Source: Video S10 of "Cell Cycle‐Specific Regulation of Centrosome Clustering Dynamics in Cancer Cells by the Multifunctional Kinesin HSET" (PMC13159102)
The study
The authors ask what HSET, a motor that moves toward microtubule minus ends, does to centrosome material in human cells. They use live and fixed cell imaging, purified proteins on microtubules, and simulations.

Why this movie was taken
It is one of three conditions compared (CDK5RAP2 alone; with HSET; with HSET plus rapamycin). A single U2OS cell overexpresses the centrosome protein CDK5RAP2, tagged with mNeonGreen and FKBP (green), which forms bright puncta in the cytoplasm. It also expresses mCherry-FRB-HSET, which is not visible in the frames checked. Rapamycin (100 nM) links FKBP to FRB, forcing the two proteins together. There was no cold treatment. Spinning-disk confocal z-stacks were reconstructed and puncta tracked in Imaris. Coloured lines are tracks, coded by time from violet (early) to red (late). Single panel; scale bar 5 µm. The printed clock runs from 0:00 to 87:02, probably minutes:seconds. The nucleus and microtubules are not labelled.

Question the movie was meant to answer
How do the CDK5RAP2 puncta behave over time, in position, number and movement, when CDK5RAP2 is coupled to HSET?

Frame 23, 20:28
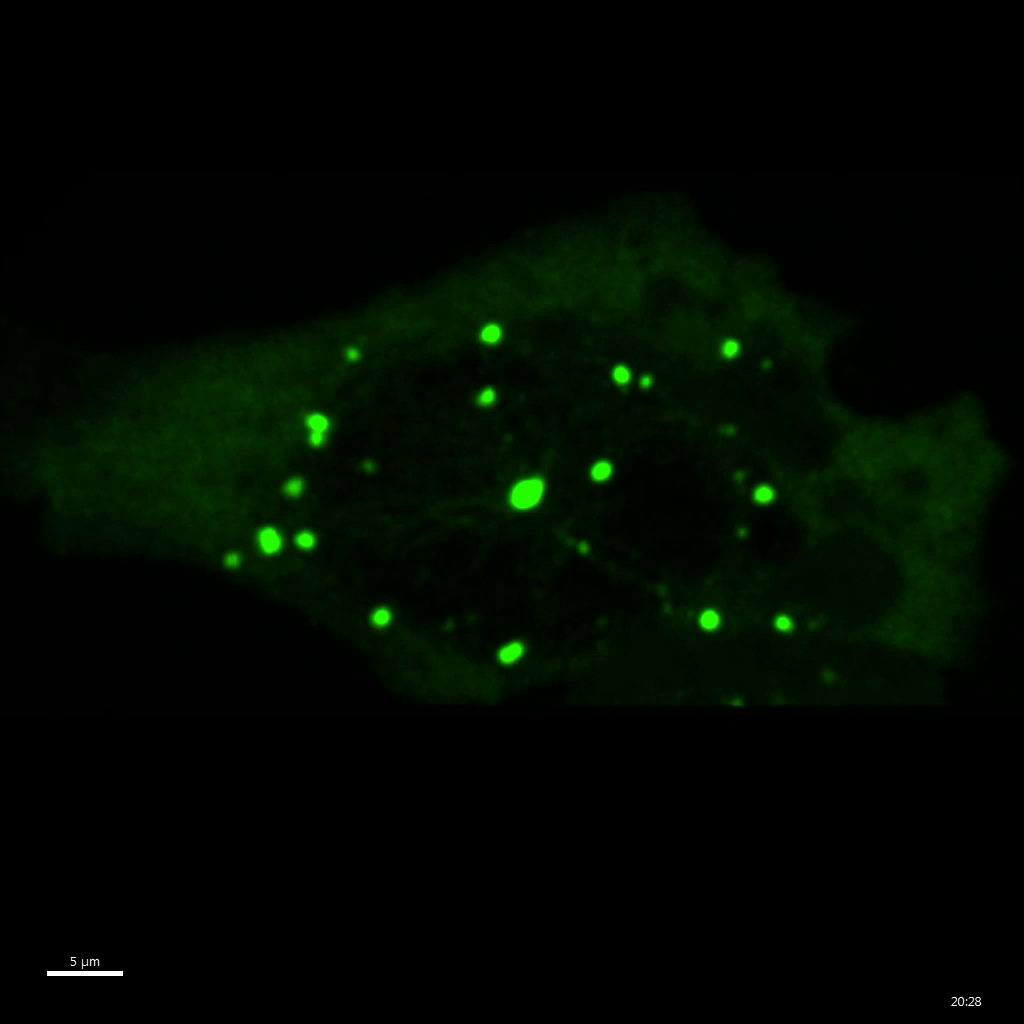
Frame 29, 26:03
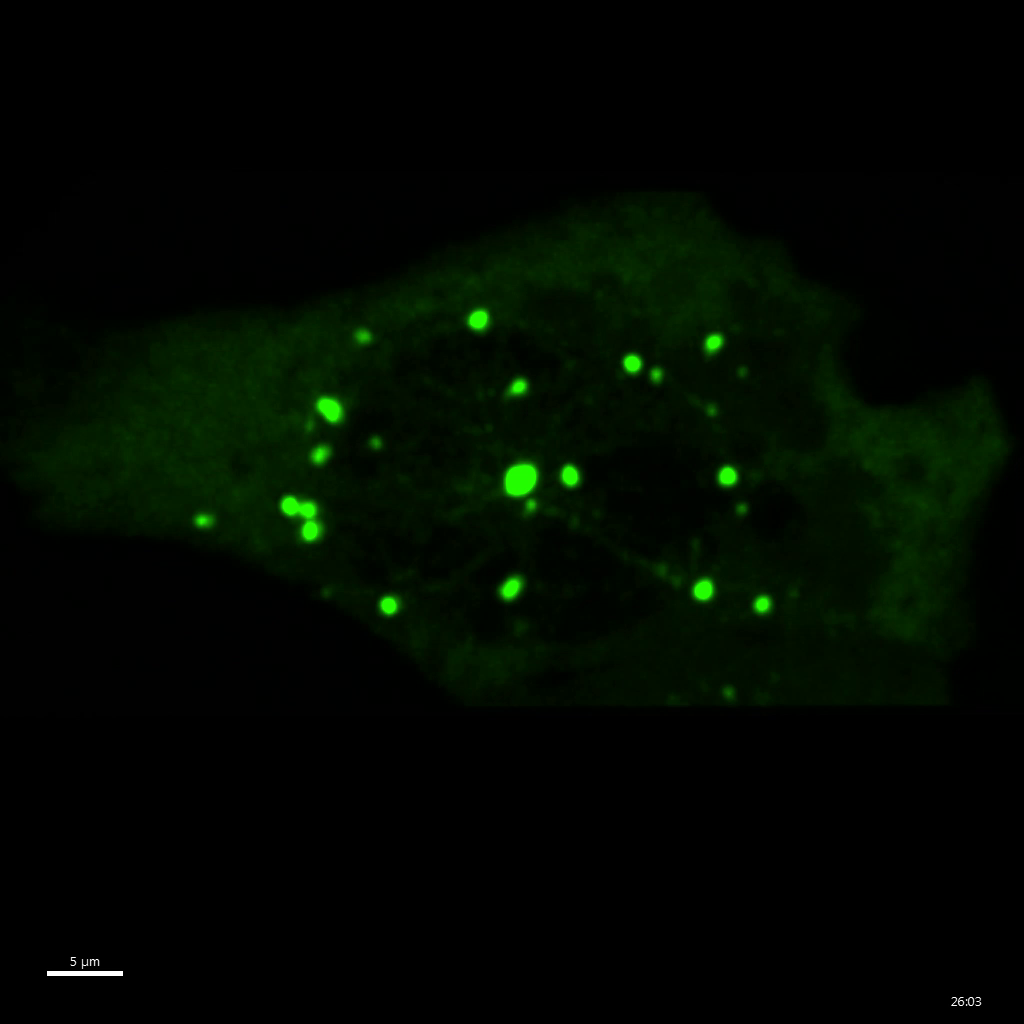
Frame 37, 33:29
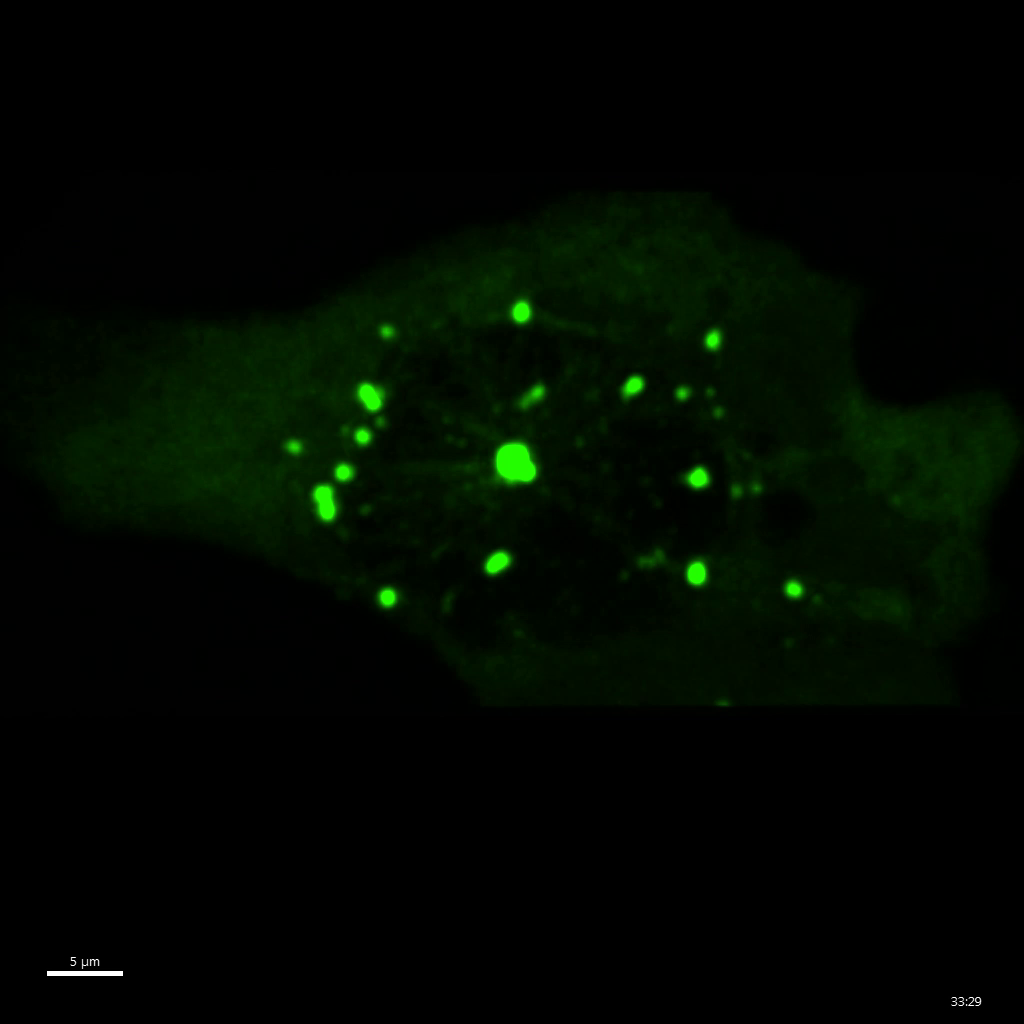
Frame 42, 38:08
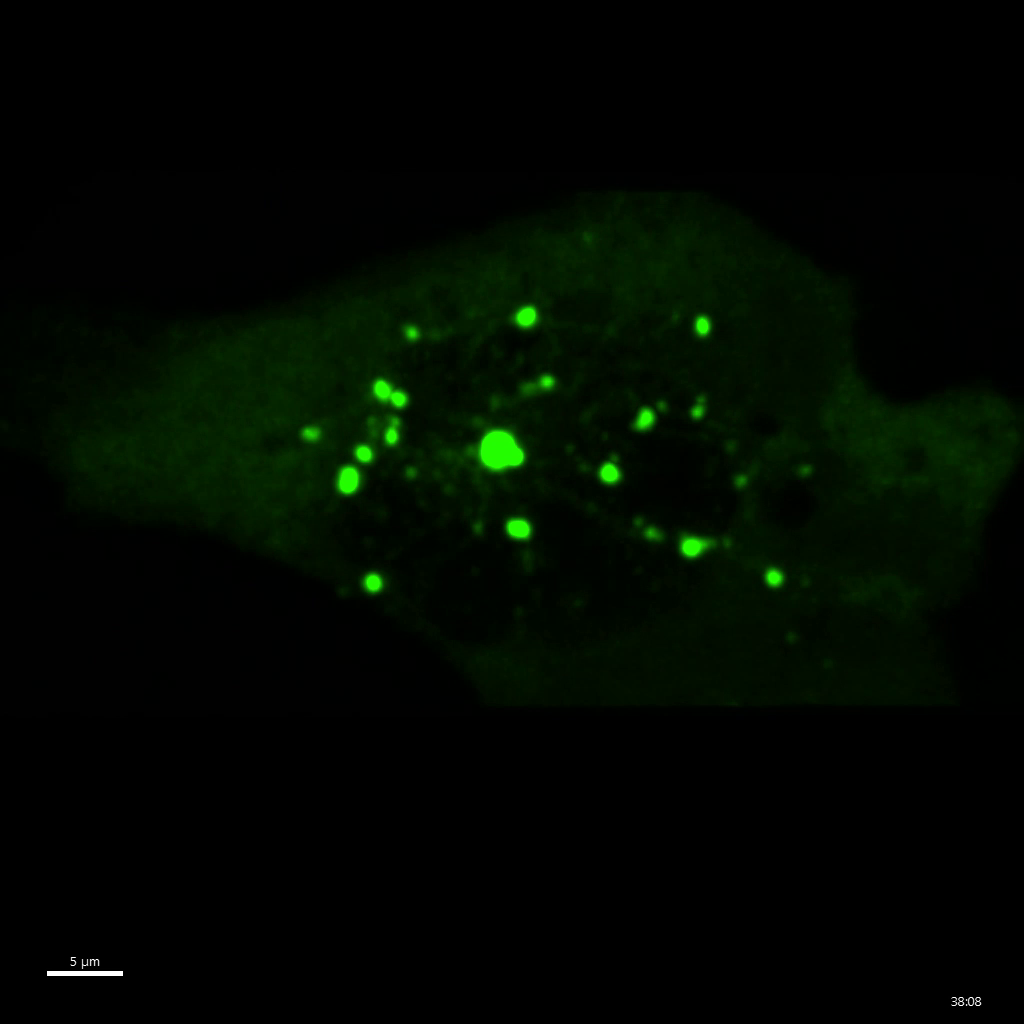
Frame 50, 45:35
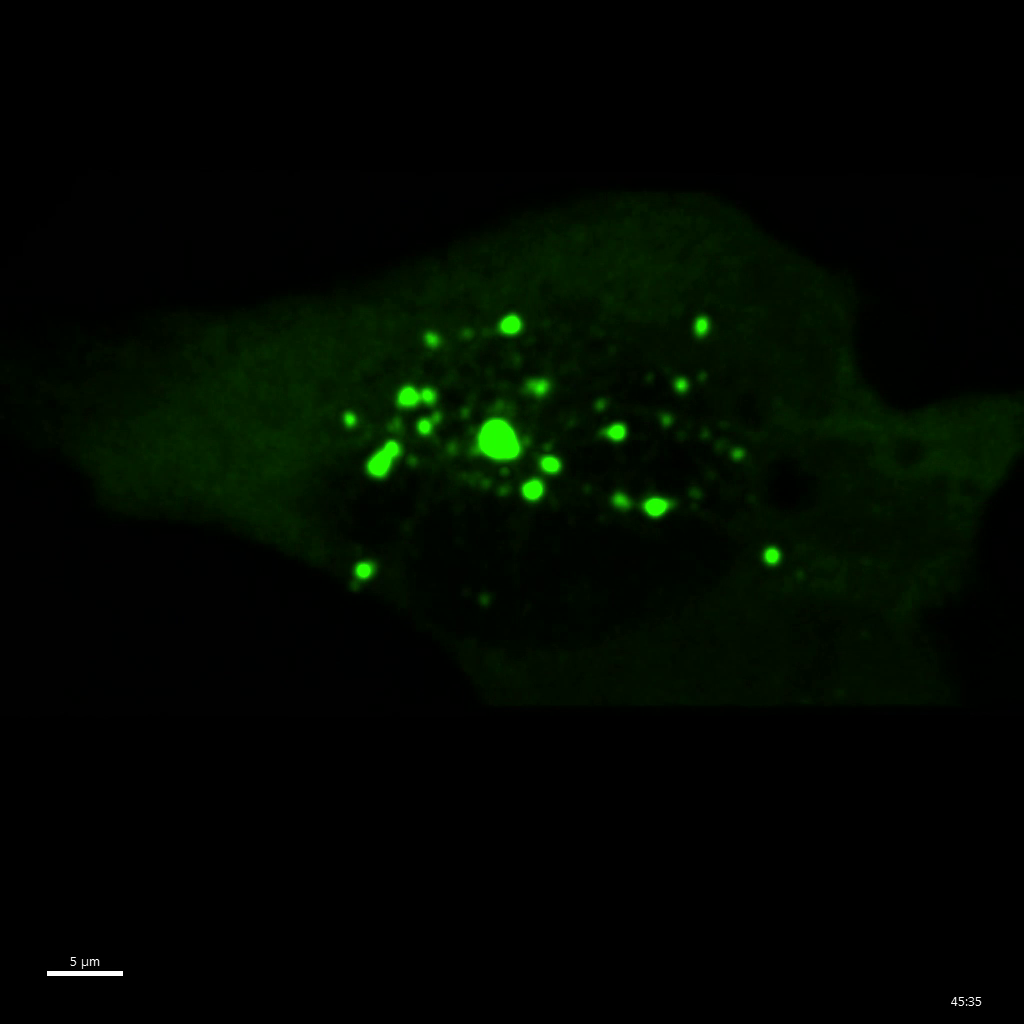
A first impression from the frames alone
One assembly is drawn out and dims before reaching the hub, as if material is being stripped toward it. Seen: this punctum is compact and bright at about 16-20 min, then becomes a dim elongated streak at 31-33 min pointing roughly hubward. By 36-38 min it is a small spot trailing material on the hub side. It loses brightness while still micrometres from the hub, whereas its upper partner stays round and bright. Inference: motors may pull CDK5RAP2 out of a soft assembly along a microtubule, transferring material without contact. Dissolution, breakup into several puncta, or a change in depth could look similar.

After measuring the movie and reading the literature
A centrosome-protein clump stretches, re-rounds, then reaches hub
In one cell, one clump of centrosome protein was drawn into a dumbbell that looked dimmer, but most of its visible signal remained or came back, it became compact again, and it later met the central cluster, so the movie does not show that it was stripped away from a distance.

What cannot be tested comes first. The file is a clipped projection, so 3D intensity, hub growth and label transfer are out of reach, and neither microtubules nor HSET are visible. The supplement's S10 panels could not be viewed. Everything below concerns one event in one cell.

The first reader saw a small CDK5RAP2 punctum above the hub become a dim streak and suggested that motors were stripping its material toward the hub without contact. The streak is real. The stripping is not supported, though a small leak is not excluded.

From frame 18 to 31 (about 16-28 min) the punctum is compact. It then lengthens to aspect ratio 2.8 at frame 40, with its long axis 26-39 degrees from the hub line at frames 37-43. It passes through a teardrop, an even rod, and a dumbbell with a dimmer hub-side lobe. Its peak falls, so it looks dim.

The key test is total signal. In a mask that follows its shape, signal dips 10% (20% in the worst frame), then returns to 55.7k of the earlier 57.0k, and higher later. Against full conservation: the early values are clipped, the upper partner rose 6% meanwhile, and haze from the nearing hub may add to the late rise, so a shortfall of roughly 8% at frames 45-50 is possible. The lobe does not leave: it rejoins the head between frames 43 and 53. The main speck in the gap was there before the lobe formed and holds only 2-3% of the signal; a fainter link at frames 39-40 could have come from the lobe. By frames 63-67 the punctum, still bright, meets the hub in projection.

I favour reversible deformation. That microtubules or HSET pulled it is inference. A close rival is two bodies parting and re-merging: another tailed punctum (frames 59-76) appears to capture a speck and later absorb it.

Specificity fails. Elongated puncta were as common in the single cells of Videos 8 and 9 as here, and long axes here had no hubward bias. Lasting hubward tails were found in 3 objects here and none there, which is too few.

The paper already says these puncta deform, shows it with CDK5RAP2 alone in Fig 5G, and its Fig 6C shows this streak without comment. The nearest published case opened is dynein stretching MTOCs in mouse oocytes; worm PCM also stretches under microtubule force. What remains new is one reversible stretch in one cell. Unclipped z-stacks with labelled microtubules, or photoconversion, would settle whether anything leaks to the hub.

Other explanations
1. Two touching bodies that separate by about 1 um and re-merge, or one small body captured and absorbed (about 28%). For: dumbbell at 39-43; 1 other tailed punctum (frames 59-76) appears to get its tail by capturing a hub-side speck that is then absorbed. Against: the stage before is a smooth teardrop and evenly bright rod.
2. Motors strip material toward the hub without contact (about 6% as the main process). For: hub-side tail within about 40 deg of the hub line; faint chain at 39-40; an 8-15% shortfall relative to the partner. Against: signal mostly returns, the lobe returns, the main speck predates the lobe and holds 2-3%. A leak of the order of 10% cannot be excluded.
3. Tilt or depth change only (about 5%). Could explain part of the dip; does not readily make a separate dimmer lobe.
4. Bleaching or display artefact (<1%). The upper partner does not fall (clipped, so a weak control) and the second rendering agrees.

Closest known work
Nearest: PMC4501430 (opened): dynein stretches acentriolar MTOCs into ribbons along the nuclear envelope in mouse oocytes, microtubule-dependent, with later merging. Same kind of plasticity; differs in cell, motor and outcome (fragmentation).
PMC13159102 (source, opened): same cell; reports deformation, transport and fusion in general and splitting in vitro, not this event.
PMC7147112 (opened): C. elegans PCM is stretched and fractured by microtubule pulling and can stretch while connected when ductile; other stage and organism.
PMC9307276 (opened): dynein moves GFP-CDK5RAP2 clusters and microtubules shape them in interphase human cells; FKBP-FRB-recruited kinesin-14 clusters CAMSAP2 minus ends with PCM; passages read do not describe one cluster stretching and recoiling.
PMC5829501, PMC4542290 (abstracts only): pulling forces disassemble PCM; weakened outer PCM disperses along microtubules.
Left as new: only the one reversible stretch and return of an interphase CDK5RAP2 punctum in a cell with forced HSET coupling.

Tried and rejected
Long-axis census, high threshold, went against specificity: elongated puncta-frames main 58 of 1002 (5.8%), Video 9 98 of 1032 (9.5%; 60 of the 98 unsaturated), Video 8 66 of 1015 (6.5%); no hubward bias in main (18 axes within 30 deg, 18 beyond 60).
First low-threshold tail census: 21 of 27 tailed frames in main within 45 deg of the hub, but from a few objects, and bright cytoplasm made control counts unusable. With local background: 6 objects with tails of 3 or more frames in main (3 with median angle below 45 deg, one the target; the other 3 at 50-91 deg), 3 in Video 9 (none below 45), 0 in Video 8. Too few to claim specificity.
Single-Gaussian totals at frames 40-42 rejected as misfit. The right-hand reference punctum was lost by the tracker, leaving only the clipped upper partner.

